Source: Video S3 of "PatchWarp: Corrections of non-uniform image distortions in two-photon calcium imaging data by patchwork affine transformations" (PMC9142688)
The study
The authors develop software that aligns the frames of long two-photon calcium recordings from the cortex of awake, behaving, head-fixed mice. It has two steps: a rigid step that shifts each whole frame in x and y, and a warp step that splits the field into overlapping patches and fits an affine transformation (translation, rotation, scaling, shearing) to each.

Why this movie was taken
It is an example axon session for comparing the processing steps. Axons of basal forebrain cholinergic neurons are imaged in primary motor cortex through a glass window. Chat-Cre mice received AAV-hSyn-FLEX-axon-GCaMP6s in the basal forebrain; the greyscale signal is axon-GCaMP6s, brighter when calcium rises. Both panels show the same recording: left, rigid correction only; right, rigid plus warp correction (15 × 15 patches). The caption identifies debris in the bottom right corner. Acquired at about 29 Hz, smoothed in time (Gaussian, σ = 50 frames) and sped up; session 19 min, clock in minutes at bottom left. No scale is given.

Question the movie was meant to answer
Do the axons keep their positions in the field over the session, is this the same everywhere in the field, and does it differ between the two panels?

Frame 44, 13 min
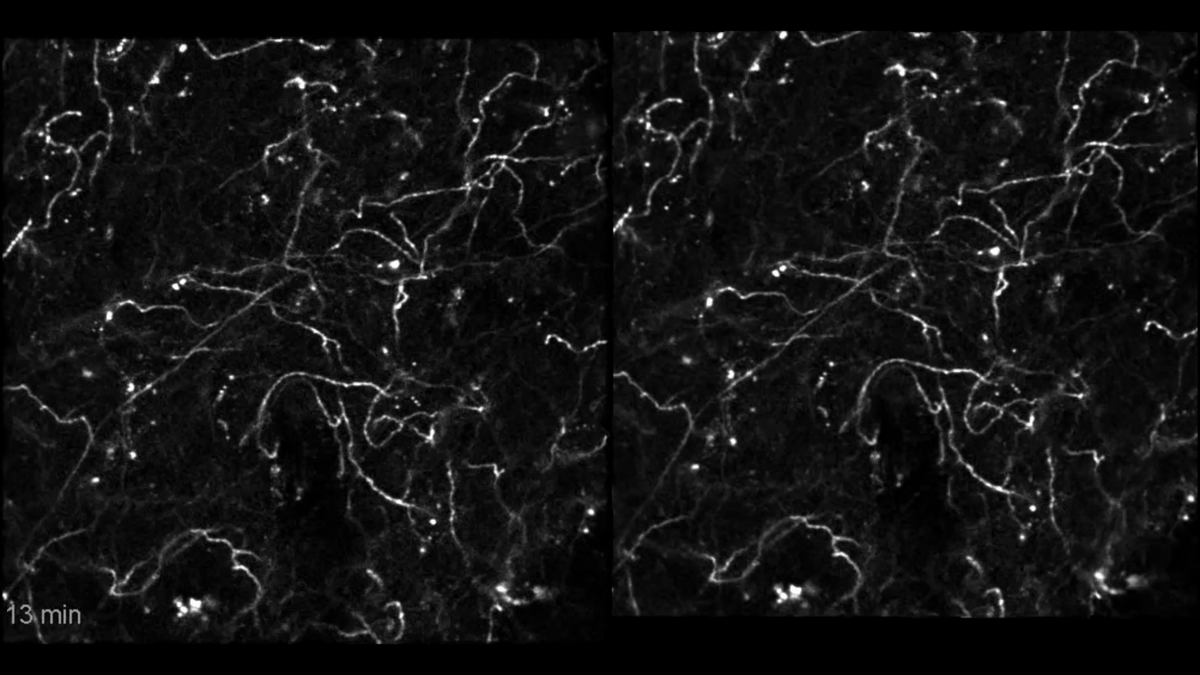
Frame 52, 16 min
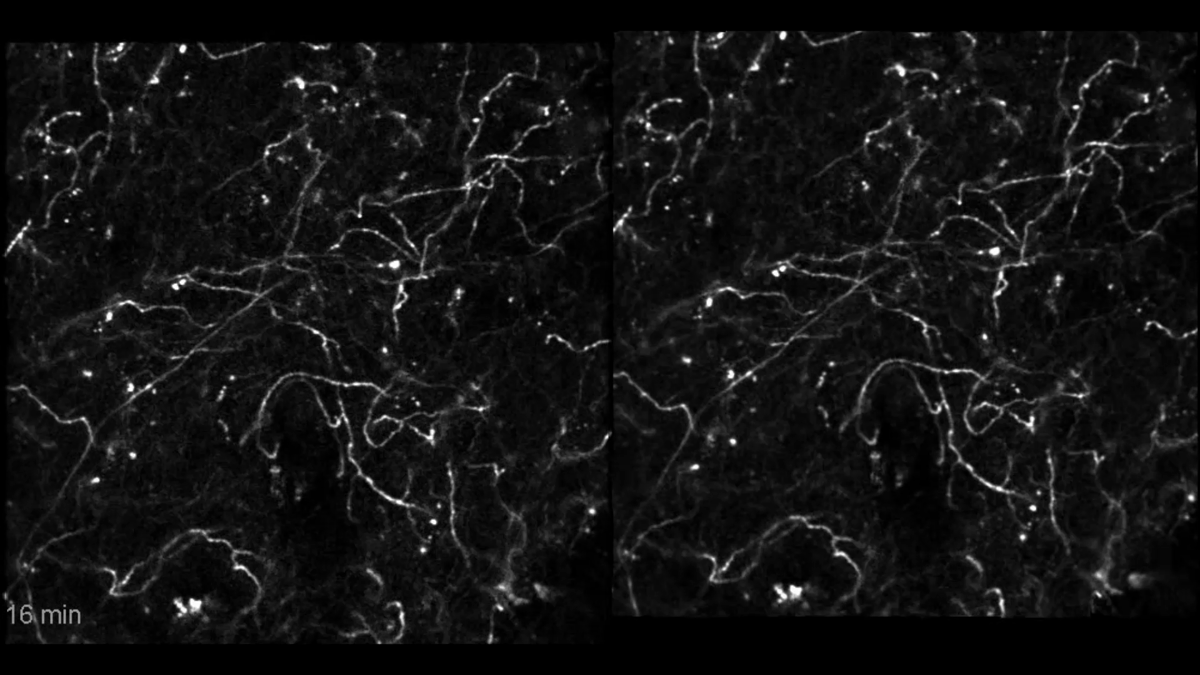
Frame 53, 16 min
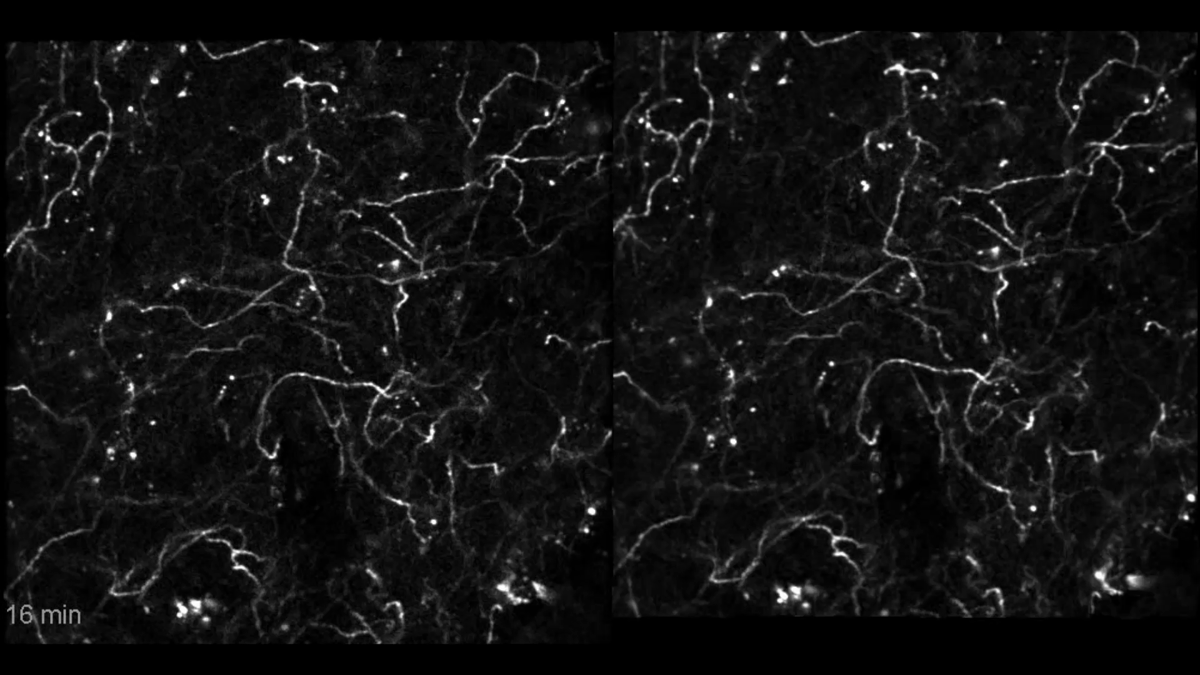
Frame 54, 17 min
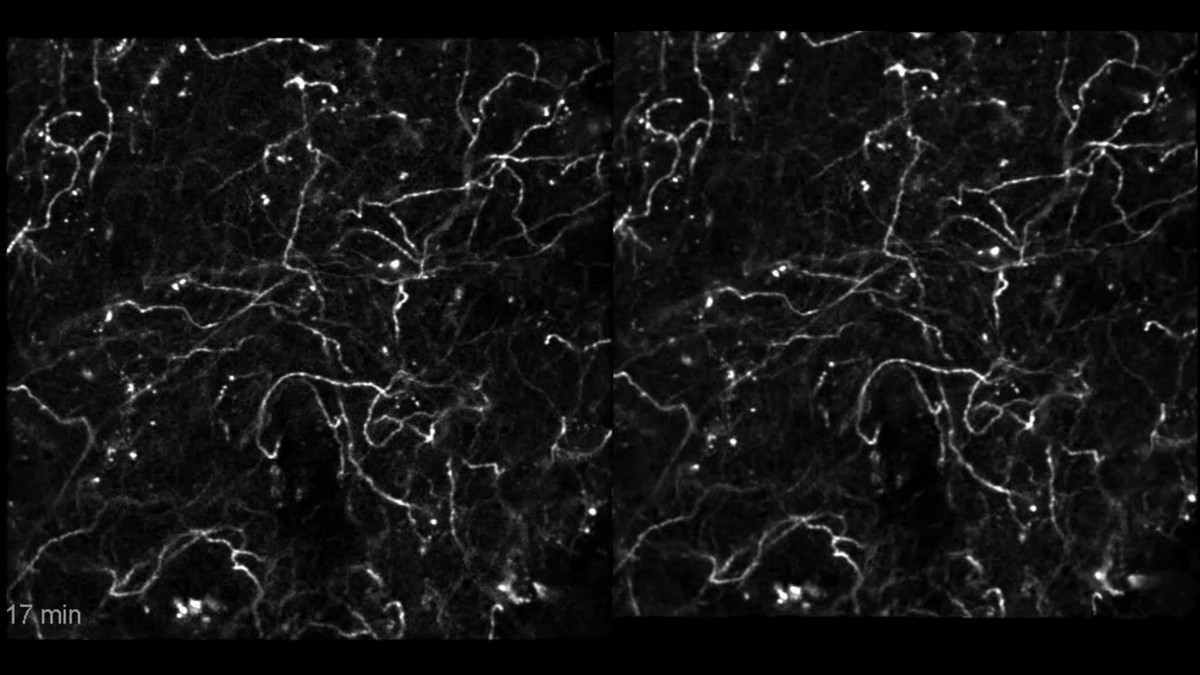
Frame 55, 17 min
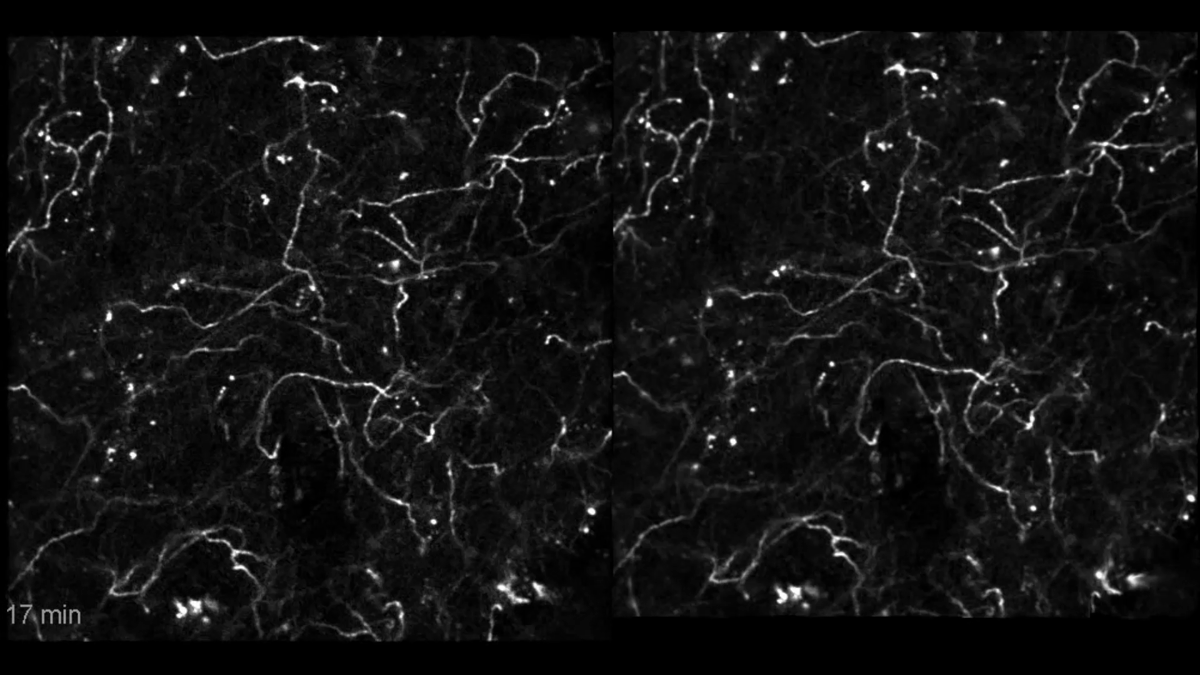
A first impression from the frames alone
Slow creep followed by a sudden depth jump, like a stick-slip release. From 13 to 16 min the arbor refocuses gradually and the border creeps steadily. Between frames 52 and 53 the view jumps back past any earlier depth, and in the next sample the border reverses part of its creep. Build-up, fast release and overshoot would fit tissue or the head mount storing strain and slipping, but a postural change or refocusing by the operator would look similar. The sequence is seen; the mechanical reading is inference.

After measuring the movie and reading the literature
Imaged axons jump in depth and stay shifted
About 16 minutes into one recording of axons in an awake mouse's cortex, the imaged plane shifted suddenly along the same depth direction in which it had been jittering all session and did not go back, without convincing evidence that strain had first built up in depth and then slipped.

The tests that would name a cause could not be run: the movie has no stage log, body video or z-stack, and one frame every ~19 s. What follows concerns one event in one recording.

Thin axons lie at different depths, so when the brain moves a little along the optical axis one set fades and another appears. Between frames 52 and 53 the long diagonal axon fades and the upright fibre above it sharpens. All 16 tiles of the field move the same way, and 15 of 16 then stay beyond every earlier eight-frame mean. Both panels agree (r=0.99) and equal shares of bright pixels gain and lose, so this is neither a calcium rise nor a display change. "Past any earlier depth" holds for 5 of the 8 later frames.

The claimed loading in depth is not established. Trends before the jump do point the opposite way, but none of four windows is significant (p=0.16-0.33). The plane jitters along the same direction all session (map correlation 0.82): 7 of 51 earlier intervals jump by at least 70% of this step, five of them before the border began to creep. Only two go the same way, and none lasts. Persistence is what is unusual.

The sideways part is real. The border is flat to frame 28, creeps about 8 movie pixels by frame 52, shows its largest single drop of 59 at 53-54, then creeps again at a similar or faster rate. Template blocks do not change there. One sawtooth therefore exists. Against a single release, the depth jump precedes most of the border fall by one sample, and the horizontal stretch takes its largest increment at 52-53 in its drift direction, advancing instead of releasing. That increment is small, but it shows that the field shape did change slightly with the jump. Blocks of 17 s limit this test.

I favour a lasting shift along an existing jitter direction added to slow drift (0.55); manual refocus is about 0.22 and stick-slip about 0.1. Posture as the cause is inference.

The source paper attributes slow distortion to behaviour, vessels and mechanical instability and fast residuals to sinus dilation, and none of the figures opened plots position or depth over time. Axial shifts with opposite brightness changes in neighbouring boutons are published in running mice (PMC7318612), and jumps with slow drift in PMC5559509. New here is only one persistent example with a partial sideways reset. Other movies cannot test it.

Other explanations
1) Manual refocus or stage movement, about 0.22. For: one abrupt, lasting, whole-field step (16 of 16 tiles). Against: same direction as natural jitter; main border fall one sample later. Not tested: no log, and no statement on refocusing found in Methods.
2) Stick-slip release of stored strain, about 0.1. For: one sideways creep, about half reversed, then creep at a similar or faster rate (0.35+/-0.07 before, 0.47+/-0.08 after); the border drop is the largest of 59. Against: 1 cycle only; no significant depth build-up in 4 of 4 windows; depth jump (52-53) and main border fall (53-54) in different ~19 s intervals, though with a border change of -0.8 px already at 52-53; dx/dx advances instead of releasing. Stretch is estimated in 500-frame (~17 s) blocks, so timing within the event is not resolved.
3) Vascular change such as sinus dilation, named by the authors for fast distortion, about 0.08. For: the small stretch increment at 52-53. Against: it is small (about 0.02 px per 100 px) beside a whole-field refocus. Not tested: no vessel signal.
4) Registration, template or compression artefact, about 0.04. Against: template blocks end near frames 12, 24, 36 and 48; both panels agree (r=0.99); top and bottom borders agree.
5) Calcium activity alone, about 0.01: neighbouring structures brighten and dim in fixed opposite sets.

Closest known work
PMC7318612 (Ryan et al. 2020; passages opened), nearest. Same: axial shifts of several microns in head-fixed awake mice make some boutons brighten while others dim; whole-field, without rotation. Differs: measured against a reference stack and tied to running bouts; the passages read describe no lasting step.
PMC5559509 (passages opened). Same: sudden jumps together with slow drift of the imaging location. Differs: cell bodies and signal traces; no build-up or release claim.
PMC9142688 (source, opened): slow distortion and likely causes, no time course.
A search for stick-slip brain displacement under a cranial window returned only faults and actuators.
Left as new: only that one such depth shift persisted for the remaining 8 sampled frames and was followed by a partial sideways reset, n=1.

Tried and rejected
My first draft said in-plane stretch shows no step at 53. That was too strong: dx/dx has its largest of 31 increments there; it is a small advance, not a release. PCA on all frames let the step dominate and was replaced by axes from earlier frames only. The left and right panels' own first components correlated -0.16; they need not describe the same change, and a fixed jitter axis gave 0.99. Border against depth jitter was inconsistent: bottom edge r=-0.64, top edge +0.18, so it is not used. Template switch checked and rejected. Panel registration first failed on a library argument. Searches for posture-driven brain motion found no closer open paper.

